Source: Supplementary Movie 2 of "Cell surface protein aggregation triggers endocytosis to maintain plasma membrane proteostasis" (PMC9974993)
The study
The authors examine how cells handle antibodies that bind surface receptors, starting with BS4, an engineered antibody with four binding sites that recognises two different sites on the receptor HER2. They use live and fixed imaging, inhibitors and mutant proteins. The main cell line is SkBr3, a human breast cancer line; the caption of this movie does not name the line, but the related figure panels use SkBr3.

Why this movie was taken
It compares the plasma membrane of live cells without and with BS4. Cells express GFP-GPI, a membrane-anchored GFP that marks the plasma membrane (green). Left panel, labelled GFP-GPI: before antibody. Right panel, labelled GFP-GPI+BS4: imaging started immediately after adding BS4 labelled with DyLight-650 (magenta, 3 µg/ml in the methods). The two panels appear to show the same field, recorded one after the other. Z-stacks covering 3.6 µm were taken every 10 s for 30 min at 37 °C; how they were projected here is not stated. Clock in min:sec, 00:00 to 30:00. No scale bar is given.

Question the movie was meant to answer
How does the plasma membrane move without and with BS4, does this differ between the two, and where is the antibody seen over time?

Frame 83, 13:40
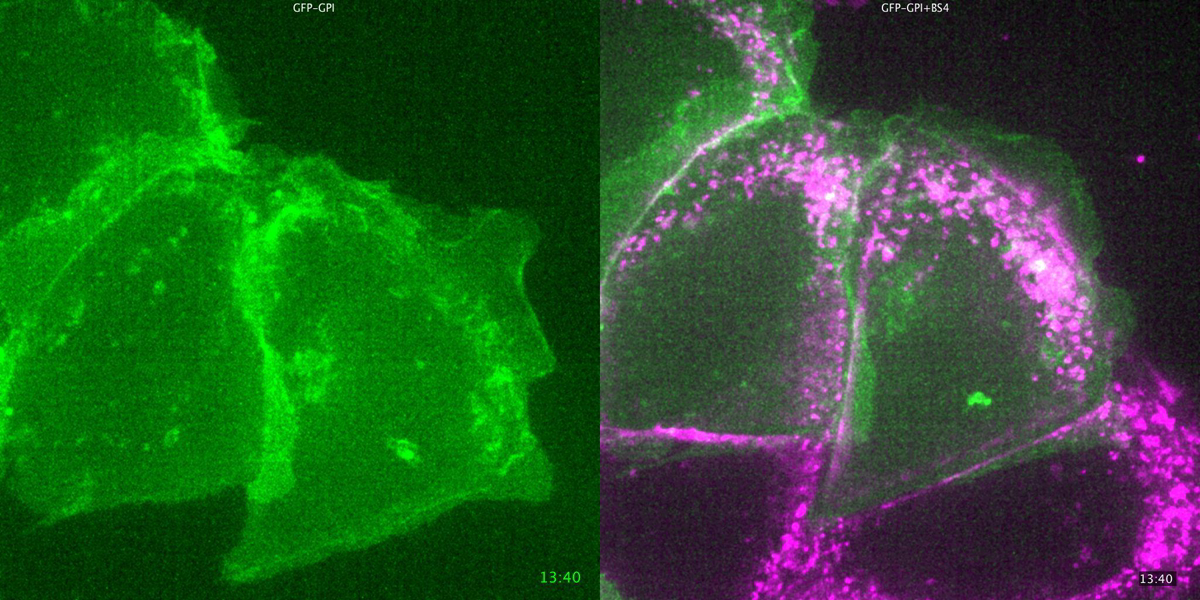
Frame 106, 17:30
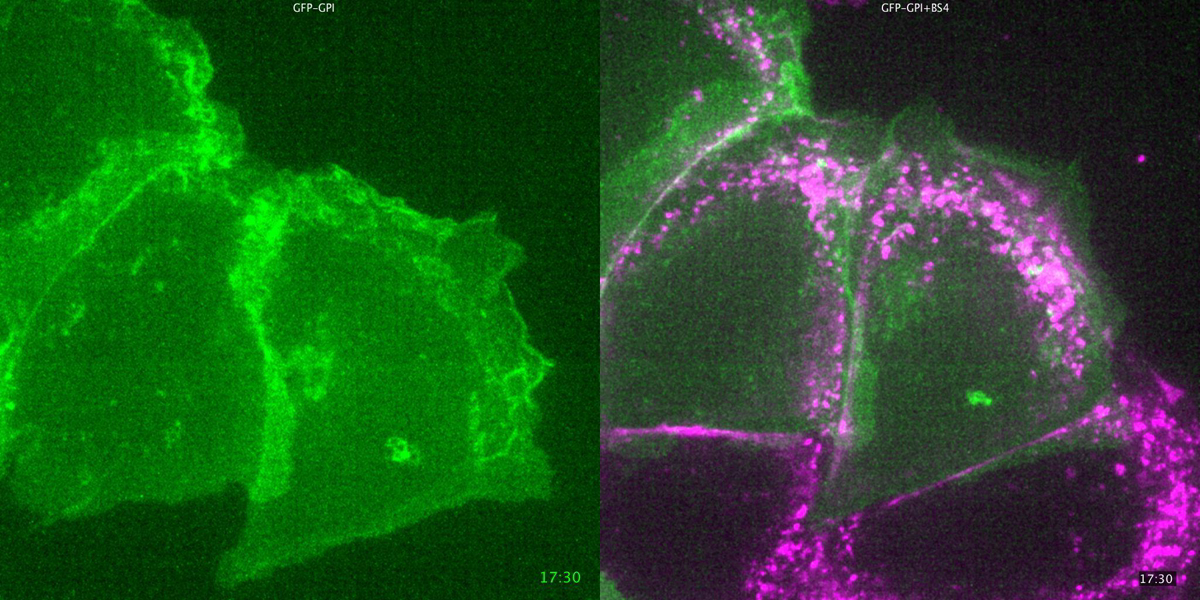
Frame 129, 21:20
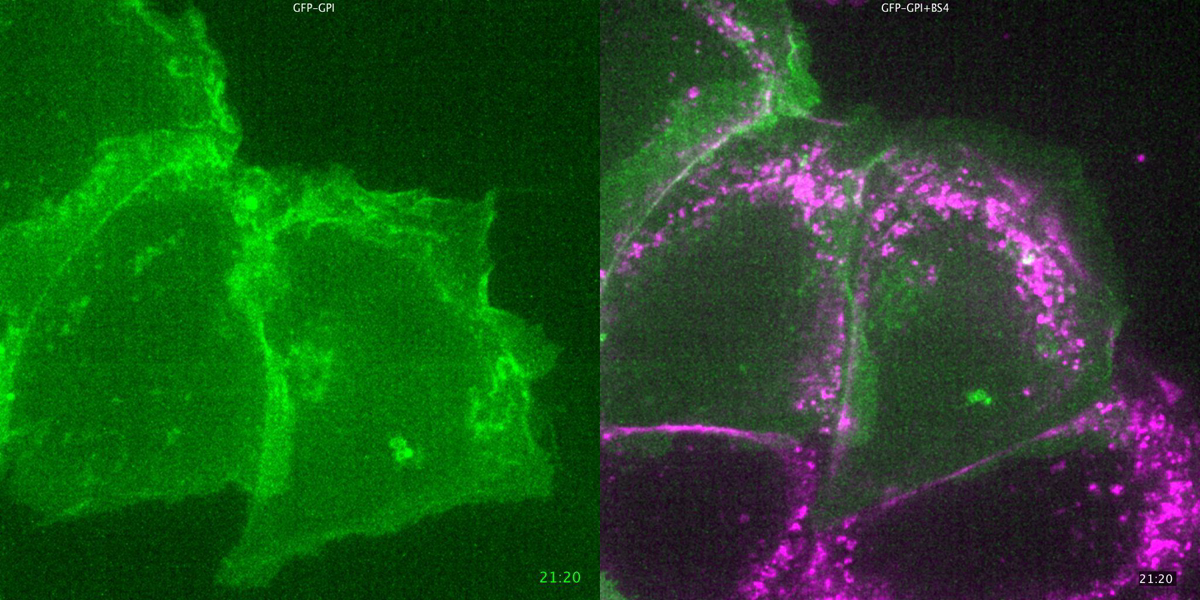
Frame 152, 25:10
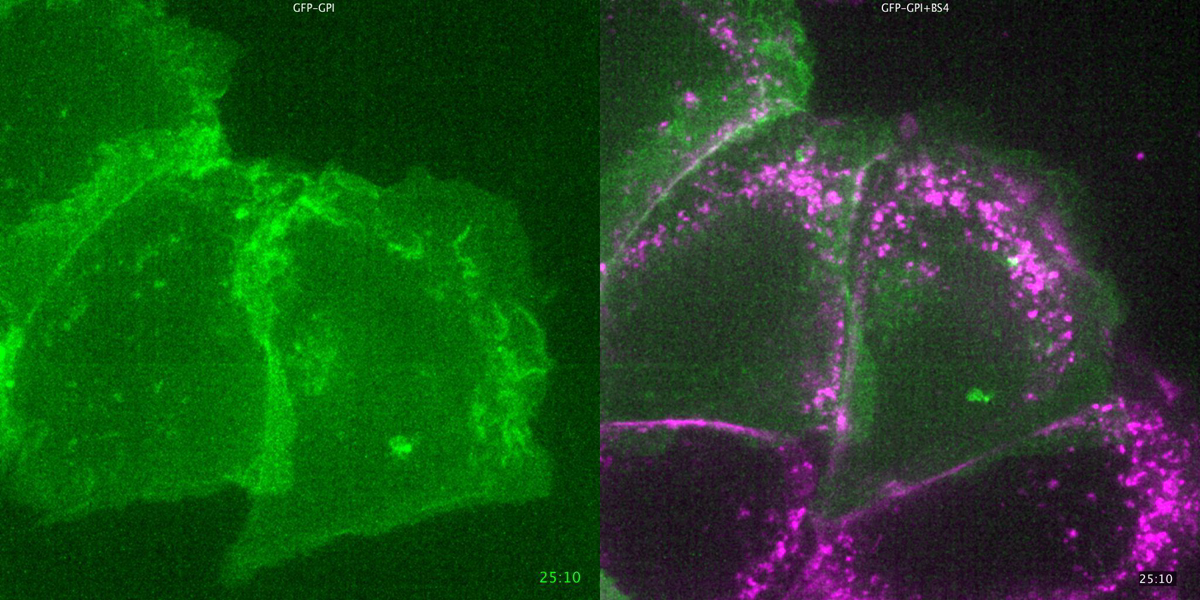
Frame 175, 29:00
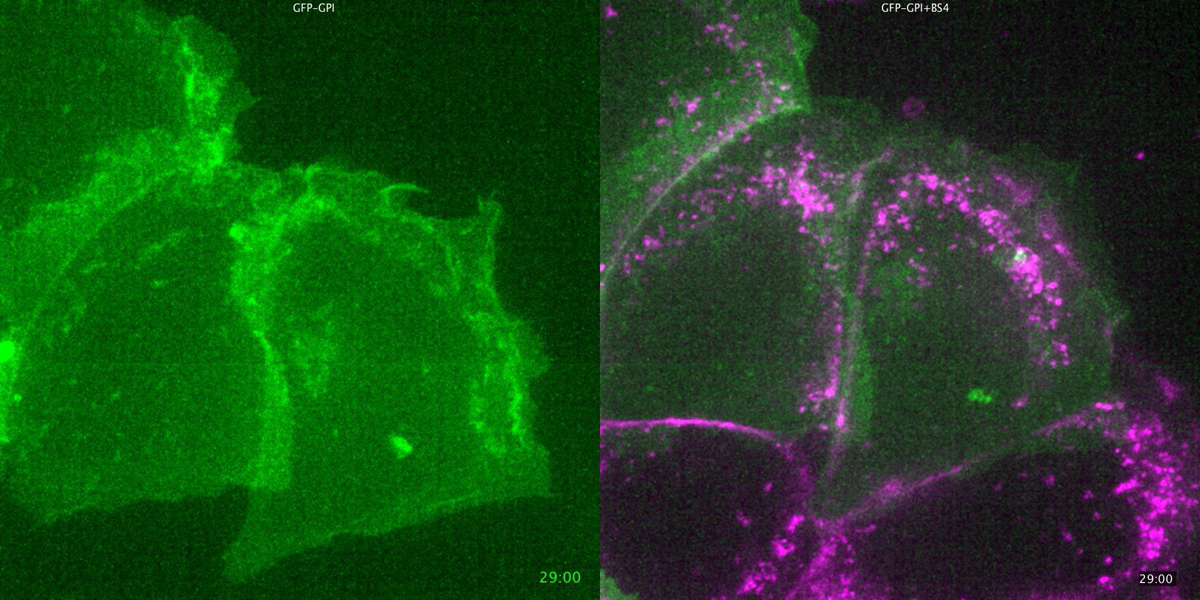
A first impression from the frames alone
A GFP-GPI compartment lights up within one frame and persists as a cluster of small rings. Seen: absent through 12:00 and bright by 12:50 in the sampled frames; notes place onset within 10 s at 12:10. It lies away from ruffles, becomes lobed or ring-like and persists; a BS4-free body in the matching place is present at 00:00 of the later recording. Known: GFP fluorescence is lost in acid. Inference: sudden alkalinisation, leak or fusion opening of an acidic endolysosomal compartment, perhaps light-induced, would unmask GFP; movement into the slab is the alternative.

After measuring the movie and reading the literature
Membrane body suddenly appears inside a cell, persists
Once, in one living cell before any antibody was added, a spot of green membrane marker went from almost invisible to saturating brightness within 10 seconds, grew into a cluster of micrometre-sized rings over about 100 seconds, and was still there through a second 30-minute recording; the movie cannot say whether a dark acidic compartment lost its acidity or a bright body moved into view.

The deciding tests, single z-planes and a pH-insensitive tag, cannot be run on this projected movie, so the cause stays open. What follows is one event in one cell.

Before any antibody was added, the right-hand cell held only faint, shifting specks in its lower interior. At 12:00 a compact dot appears, 41 grey levels above its surroundings. Ten seconds later, within two pixels of it, there is a saturated spot about 1.1 um across. By the next frame it is a ring with a smaller ring attached. Its area nears a plateau in 30-40 s, and between frames 78 and 84 further arcs and rings appear. It is present in 108 of 108 frames from onset and 0 of 73 before. Registration predicts the body at the start of the antibody recording to about 3-4 px, and it lasts there for 30 min without collecting BS4. The first reader's observation is confirmed with two corrections: a faint dot precedes it by one frame, and only the onset is abrupt.

It is not an imaging fault: panel brightness and the sharpness of other structures do not change at onset, and it is the strongest such step in the movie.

GFP dims in acid (established), so a compartment with GFP-GPI inside could be dark until it leaks, fuses or opens. The compact faint dot, and the dimming of the first site as rings appear, lean that way (inference). Other measurements go against it: earlier signal at the site is dim and does not match the later rings, the bright centroid moves about 1.1 um, and Movie 5, the one other movie searched, gave 0 abrupt cases. A tilted body rolling into the 3.6 um slab would also grow over several frames, so I put movement and unmasking about equal. The many bright bodies in the EHT1864 panel of Movie 5 fit a hidden pool, but are confounded by drug, time and display scaling. CD63-pHluorin fusion starts as abruptly, but those bursts average 107 s.

The paper cites Movie 2 only for unchanged membrane movement. Supplementary Fig. 3b shows the antibody recording with a pale unlabelled spot at the body's place; Fig. 2 does not show it. Sudden unmasking of acid-quenched GFP is a known principle, so this is at most a single new instance. Original z-planes at frames 72-76 would separate movement from unmasking; LAMP1, galectin-3 and a light-dose series would test identity and cause.

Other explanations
1. A bright pre-existing vesicle cluster moved or rolled into the 3.6 um slab, about 40%. For: the slab is limited; growing area and late arcs fit a tilted body entering tip-first; centroid shift about 1.1 um; no matching dim cluster beforehand. Against: the frame-73 precursor is compact, not blurred, though deconvolution could hide blur; the first bright site dims, though sideways motion would do that; other structures do not shift. Not excluded.
2. Multivesicular body or lysosome fusing with the surface, leaving vesicles trapped under the cell, about 10%. For: abrupt local onset is the signature of CD63-pHluorin fusion (PMC5839777). Against: growth for 30-100 s into micrometre rings, and about 48 min persistence versus a mean of 107 s there; no BS4 gathers at it, weak evidence because access under the cell may be poor.
3. Bright debris landing, or a surface fold or macropinosome, about 8%. For: arrival between frames is possible. Against: no approach track, no fold beforehand, away from ruffles, unfolds into rings.
4. Camera, splice, focus or scaling artefact, about 2%: made unlikely by persistence, stable surroundings and re-finding in the second recording.

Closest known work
Nearest opened: PMC5839777 (passages). CD63-pHluorin, quenched in acidic multivesicular bodies, brightens suddenly on fusion with the plasma membrane; 70-90% of the reporter is in acidic vesicles unmasked by NH4Cl; mean burst 106.55 s. Same: abrupt local onset, long signal, and (if unmasking is right) acid-masked reporter. Different: EGFP-GPI, growth into micrometre rings, tens of minutes, no proof of fusion or of pH change.
PMC7190671 (passages opened): pHluorin-M153R-CD63 shows fusion and persistent exosome deposits; those are left behind migrating cells, not ring clusters within the cell outline.
PMC11864615 (abstract only): GFP loss in lysosomes as a readout. PMC12017856 (abstract only): light-controlled rupture of organelles by an engineered tool.
Left as new: only one instance with GFP-GPI, with ring growth and long persistence, cause unproven. Searches covered titles and abstracts only.

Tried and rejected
Duplicate or spliced frames, brightness step, focus jump: none found. Early faint specks as the rings' precursor: not supported (correlation -0.15, within random range). Further abrupt interior events in this movie and Movie 5: none among the candidates displayed; the Movie 5 mock top detection was a large bright body changing shape. Hole counting failed. First detector script returned no output and was replaced by a check.

